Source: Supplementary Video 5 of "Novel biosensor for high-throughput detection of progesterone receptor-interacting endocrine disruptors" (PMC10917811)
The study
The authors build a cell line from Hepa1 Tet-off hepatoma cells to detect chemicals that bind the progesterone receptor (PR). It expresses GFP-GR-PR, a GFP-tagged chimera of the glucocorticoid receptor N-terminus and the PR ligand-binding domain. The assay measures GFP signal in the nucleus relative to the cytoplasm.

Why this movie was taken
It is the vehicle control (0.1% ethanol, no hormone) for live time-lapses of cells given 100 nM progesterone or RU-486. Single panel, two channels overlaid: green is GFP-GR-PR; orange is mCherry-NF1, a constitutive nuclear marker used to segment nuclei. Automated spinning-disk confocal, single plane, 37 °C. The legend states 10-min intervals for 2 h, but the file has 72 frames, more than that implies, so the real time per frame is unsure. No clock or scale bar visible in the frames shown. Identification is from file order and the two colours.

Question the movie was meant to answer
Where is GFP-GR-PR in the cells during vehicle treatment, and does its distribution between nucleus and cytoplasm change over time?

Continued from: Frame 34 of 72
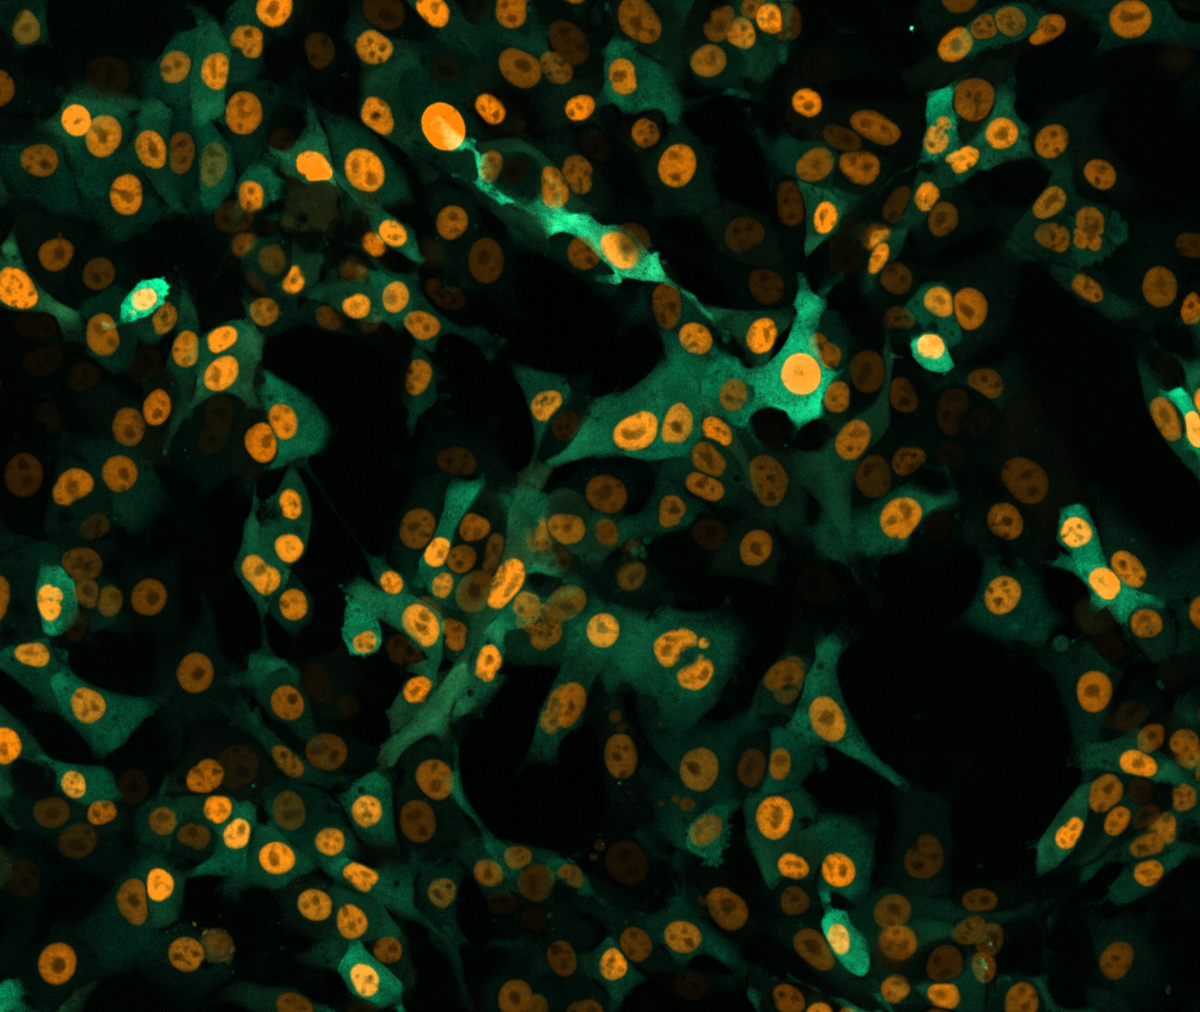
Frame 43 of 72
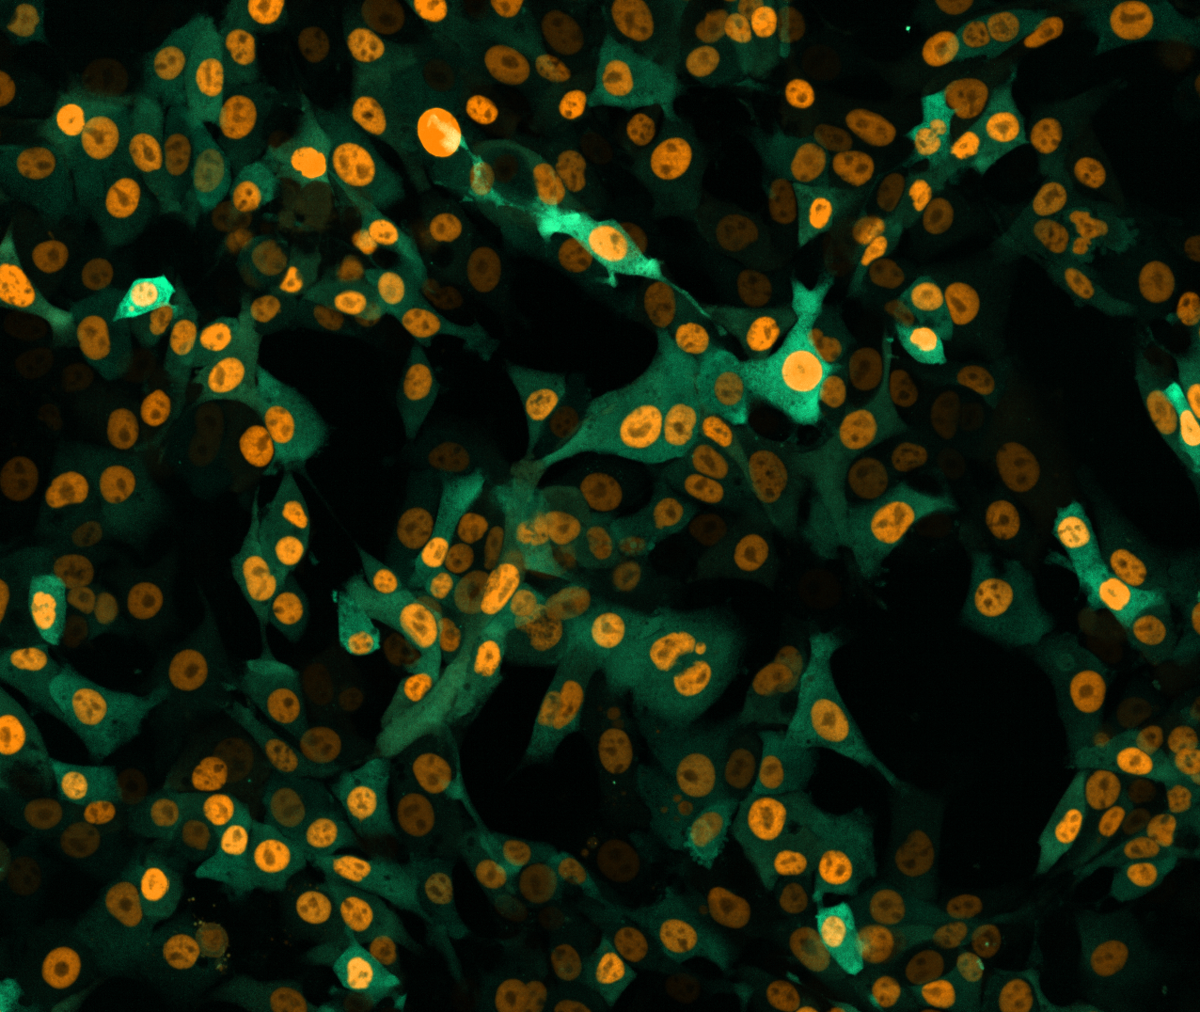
GFP-GR-PR still shows no layer-wide move into mCherry-NF1-marked nuclei, so vehicle leaves the resting distribution intact. In the bright elongated cell in the upper centre, the nucleus looks two-toned and then more even as the dim neighbour's nucleus slides across it. Its receptor signal stays near half that of its cytoplasm throughout, so this is stacking of cells and not import. The same cell's long strand toward the upper-left nucleus thins in its middle part while receptor-rich cytoplasm stays massed near its own nucleus. Its receptor-filled tip remains spread over that neighbour's large nucleus, so the process is being stretched or drawn out rather than withdrawn.

The small bright cell right of centre spreads out a pointed edge and loses its compact, glaring look, as expected of a living cell that is settling and spreading. The very bright cell on the left turns angular and extends a tail, and the star-shaped cell's tapered arm broadens and forks at its tip, so both are re-protruding. The lobed nucleus toward the upper right becomes deeply indented without dividing, probably under cytoskeletal force or from a weakened lamina.

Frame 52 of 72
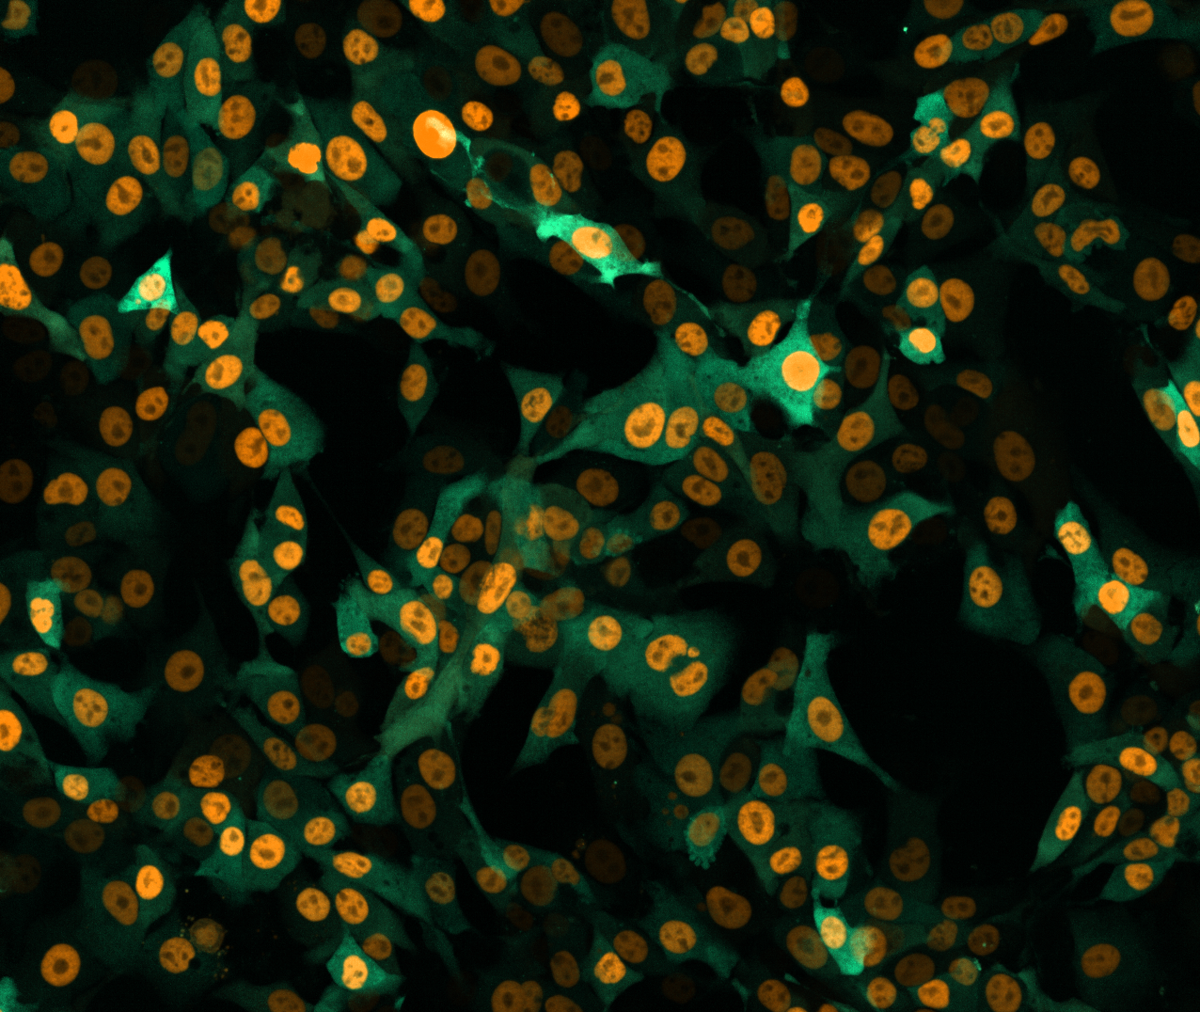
Vehicle still leaves GFP-GR-PR in its resting distribution: the receptor fills cytoplasm and processes, and no coordinated rise appears over mCherry-NF1-marked nuclei. The bright elongated cell in the upper centre keeps a nucleus about 0.6 as bright in receptor as its cytoplasm, and the dim neighbour's nucleus now slips out from beside it. Near the bottom, a bright cell pushes a blunt lobe sideways over its neighbour's nucleus, which gains a pale haze. This is overlapping cytoplasm, a reminder that crowding can mimic nuclear signal.

Adhesion and tension keep cycling. The very bright cell on the left loses its lower tail, broadens, then extends a sharp spike on the opposite side, probably by actin-driven protrusion. The star-shaped cell's forked arm shrinks back to a narrow stub. The small bright cell right of centre draws in its point again without fragmenting, so it keeps behaving as a living, motile cell. Beside the central cluster of nuclei, another small cell covered in receptor-filled blebs comes into view.

Toward the upper right, the indented nucleus opens into a smoother crescent. It remains one body, so its deformation is at least partly reversible and not division.

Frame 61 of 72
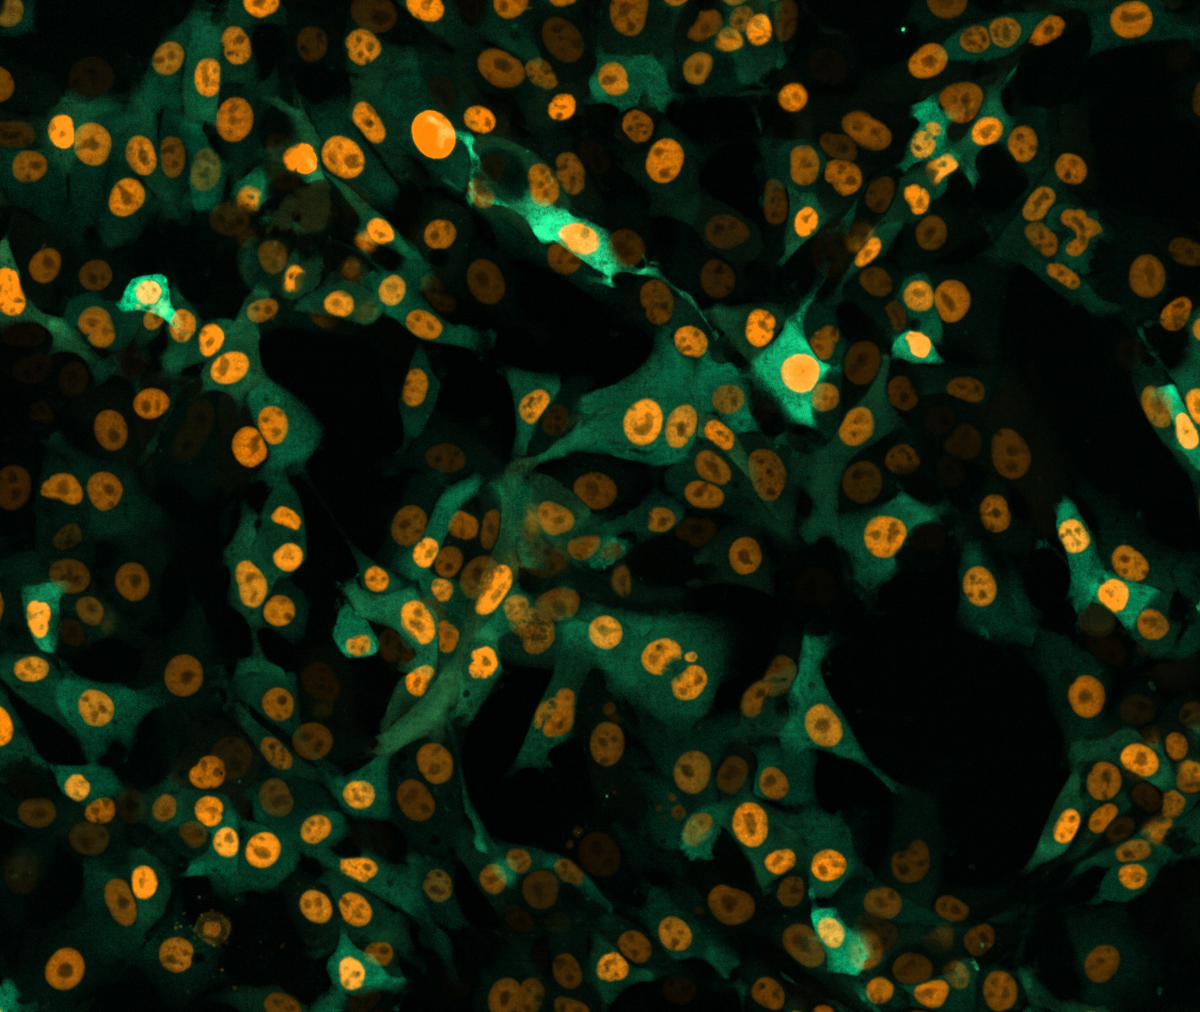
Vehicle still triggers no coordinated nuclear import: GFP-GR-PR stays diffuse through cytoplasm and processes, with no general rise over mCherry-NF1-marked nuclei. The star-shaped high expresser near the centre keeps about half as much receptor signal over its nucleus as in its cytoplasm while its body changes shape, so some receptor may be nuclear there, but it is not building up.

That cell's lower end draws into a narrower taper and its upper arm thins to a beaded strand, while the rounded gap beside it narrows and turns hazy, probably as neighbouring edges spread into it. The very bright cell on the left retracts its upward spike, rounds up and extends a short tail toward adjacent nuclei. The small bright cell right of centre becomes pointed again and its nucleus deforms too, consistent with a living cell under changing tension.

Toward the upper right, the crescent nucleus becomes strongly lobed again. Its smoothing was therefore temporary; shifting cytoskeletal forces probably keep bending it, with no division visible.

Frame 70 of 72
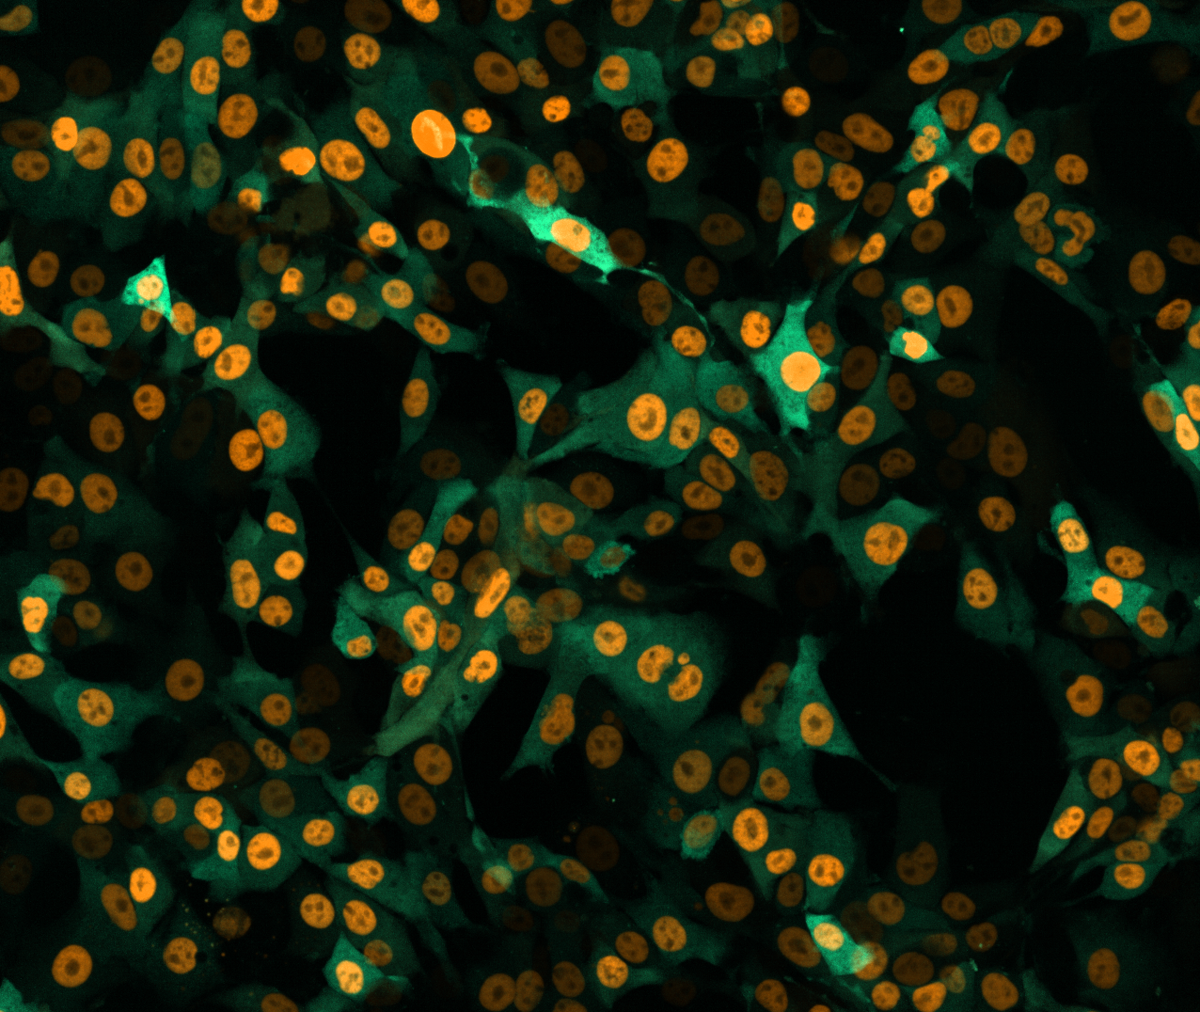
Across this interval vehicle still triggers no coordinated import: GFP-GR-PR fills cytoplasm and processes, and the typical nucleus keeps about 0.6 of the receptor signal of its cytoplasm. That fits a receptor mostly held in its resting state, though balanced shuttling would look the same.

The very bright cell on the left keeps its rounded shape at first, then raises a pointed spike on the side opposite its tail. Its nucleus keeps the same pale overlay and dark gaps, so repeated reshaping is still not accompanied by obvious nuclear accumulation. Dark, vacuole-like spots persist in its cytoplasm. Farther down the left side, another bright cell turns its blunt upper end into a rounded, ruffled front.

Among the high expressers at upper right, one nucleus is drawn from a teardrop into a body with a thin neck that reaches a neighbouring nucleus, while the open gap beside it becomes rounder. Cells there are probably pulling and squeezing past each other; the neck looks like deformation, not division. The crescent nucleus nearby stays strongly bent and undivided. Beside the central cluster, a small blebbing cell becomes sharper and brighter in receptor, with its nucleus still dimmer than its cytoplasm, while the nucleus next to it flattens into a curve.

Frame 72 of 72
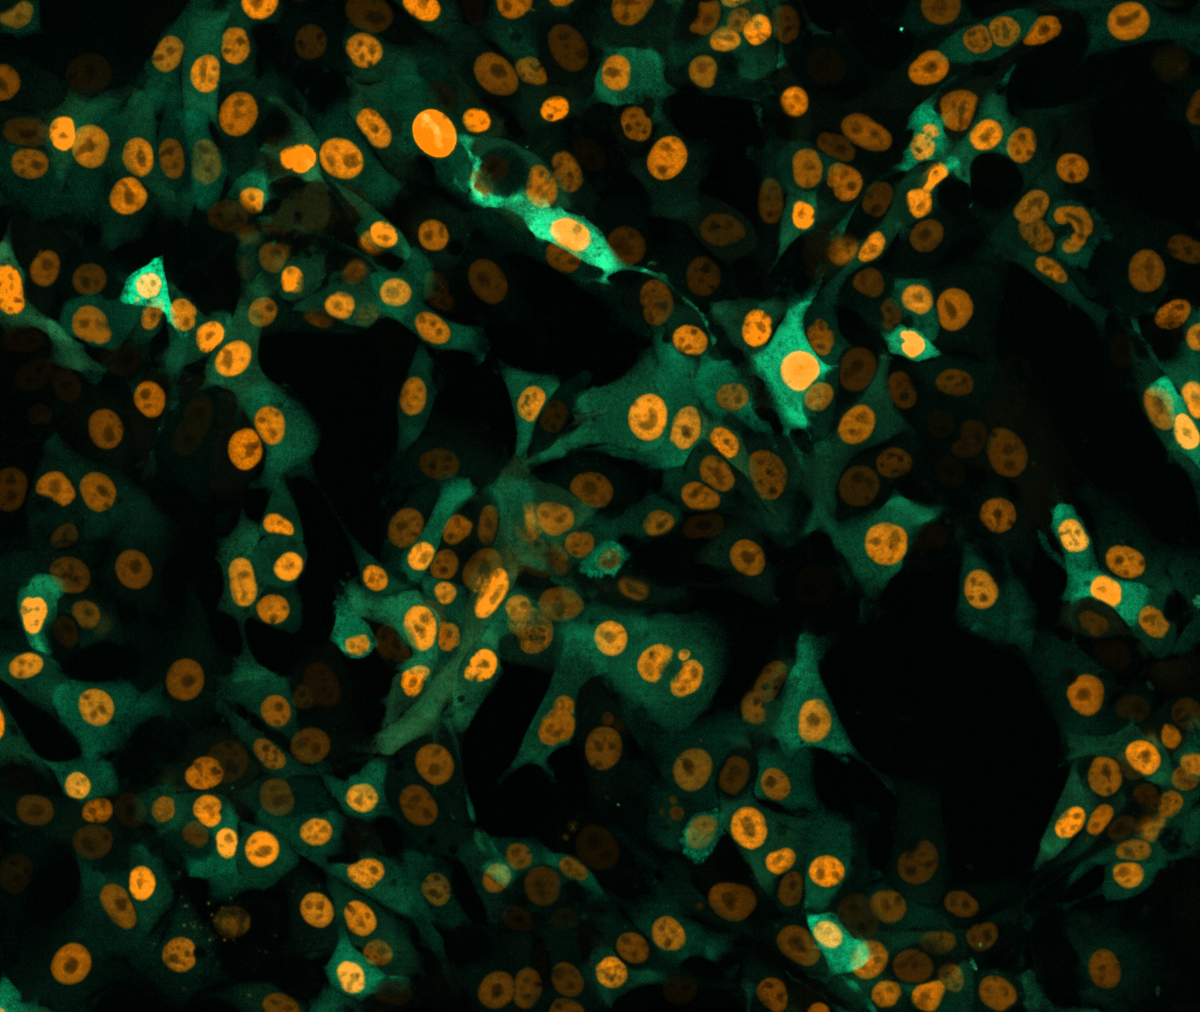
GFP-GR-PR ends the movie as it began, spread through cytoplasm and processes with no coordinated rise over mCherry-NF1-marked nuclei. The median nucleus-to-cytoplasm ratio is 0.61, the same as at the start. Sustained ethanol exposure therefore does not activate the chimera, which fits most receptor staying unliganded. This resting state includes some nuclear receptor, and a steady ratio cannot show whether it is held in place or kept level by balanced import and export.

Few cells reshape over this short interval. The very bright cell on the left holds its spike, tail and vacuole-like spots. The bright elongated cell in the upper centre brightens where its process curves around a rounded dark area, and the neighbour's dim nucleus there shrinks to a thin rim. Its receptor-filled process is probably wrapping over or squeezing that nucleus, or pushing it out of focus. The crescent nucleus at upper right stays bent and undivided. Across the movie, cells repeatedly reshaped without receptor import, making this a useful baseline for hormone-treated cells.

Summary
GFP-GR-PR is a hormone-operated switch. In other cells, unliganded GR sits in the cytoplasm with heat-shock proteins and immunophilins, and hormone sends it into the nucleus (PMC3515810); the chimera probably behaves alike. Here, with ethanol alone, the receptor stays diffuse through cell bodies and processes from frame 1 to frame 72, and the typical nucleus keeps about 0.6 of the receptor signal of the cytoplasm beside it. If the 72 frames span the stated 2 h, each is about 1.7 min; at the stated 10-min interval they would span nearly 12 h. Frame numbers are the only safe times.

The cells stay active meanwhile. The very bright cell on the left is angular at frame 9, ruffled by frame 34 and spiked by frame 52, probably through cycles of protrusion, contraction and adhesion turnover. Right of centre, a blebbing cell rises into the optical plane from about frame 16, is smooth by frame 34, then spreads and retracts without fragmenting. Toward the upper right, a nucleus notched from frame 1 becomes deeply indented by frame 43 and is strongly bent at frame 72, without dividing. These deformations occur without receptor import, so shape change alone does not trigger the switch.

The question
The movie answers it well for the population. Under vehicle, GFP-GR-PR lies mainly in the cytoplasm, and its median nucleus-to-cytoplasm ratio is flat: 0.62 at frame 1, 0.61 at frame 34 and 0.61 at frame 72. Measured the same way, the progesterone companion movie rises from 0.64 to 5.8 and the RU-486 one from 0.62 to 1.4, so a real response would have been seen.

Exclusion is not complete, because nucleoplasm holds more receptor than nucleoli. The bright elongated cell's early pale patch was receptor-rich cytoplasm overlying its nucleus: its ratio drops from about 0.7 to 0.5 between frames 9 and 16 as that cap recedes, and a dim neighbour's nucleus then slides across.

One large high expresser creeps from 0.45 to 0.52 over the movie, small enough to come from its changing shape. A steady ratio cannot distinguish retention from balanced shuttling, and the uncertain interval prevents any rate.

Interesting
Pale nuclei catch the eye in the highest expressers (frames 1, 52, 72), as if excess receptor had outrun the chaperones. The ratio hardly supports this: at frame 1 it is about 0.44 in the dimmest fifth of cells and 0.50 in the brightest. Most of the paleness is simply more receptor per cell, plus cytoplasm above and below the nucleus. A slight true excess remains possible; confocal stacks with varied Tet-off expression would settle it.

The upper-right nucleus bends, partly smooths and bends again (frames 34, 52, 72). The deformation is clear; its cause, perhaps cytoskeletal force or a weakened lamina, is a guess. Lamin and actin imaging, with myosin inhibition or microtubule depolymerisation, would test it.

The large, uniform nucleus at the end of the elongated cell's process gains a pale patch by frame 34 that becomes a narrow band by frame 72. The receptor signal alone shows the elongated cell's process tip lying across it, so this is one cell crossing another and not nuclear receptor. Confidence is high that it is the process; whether it passes above or below needs stacks.

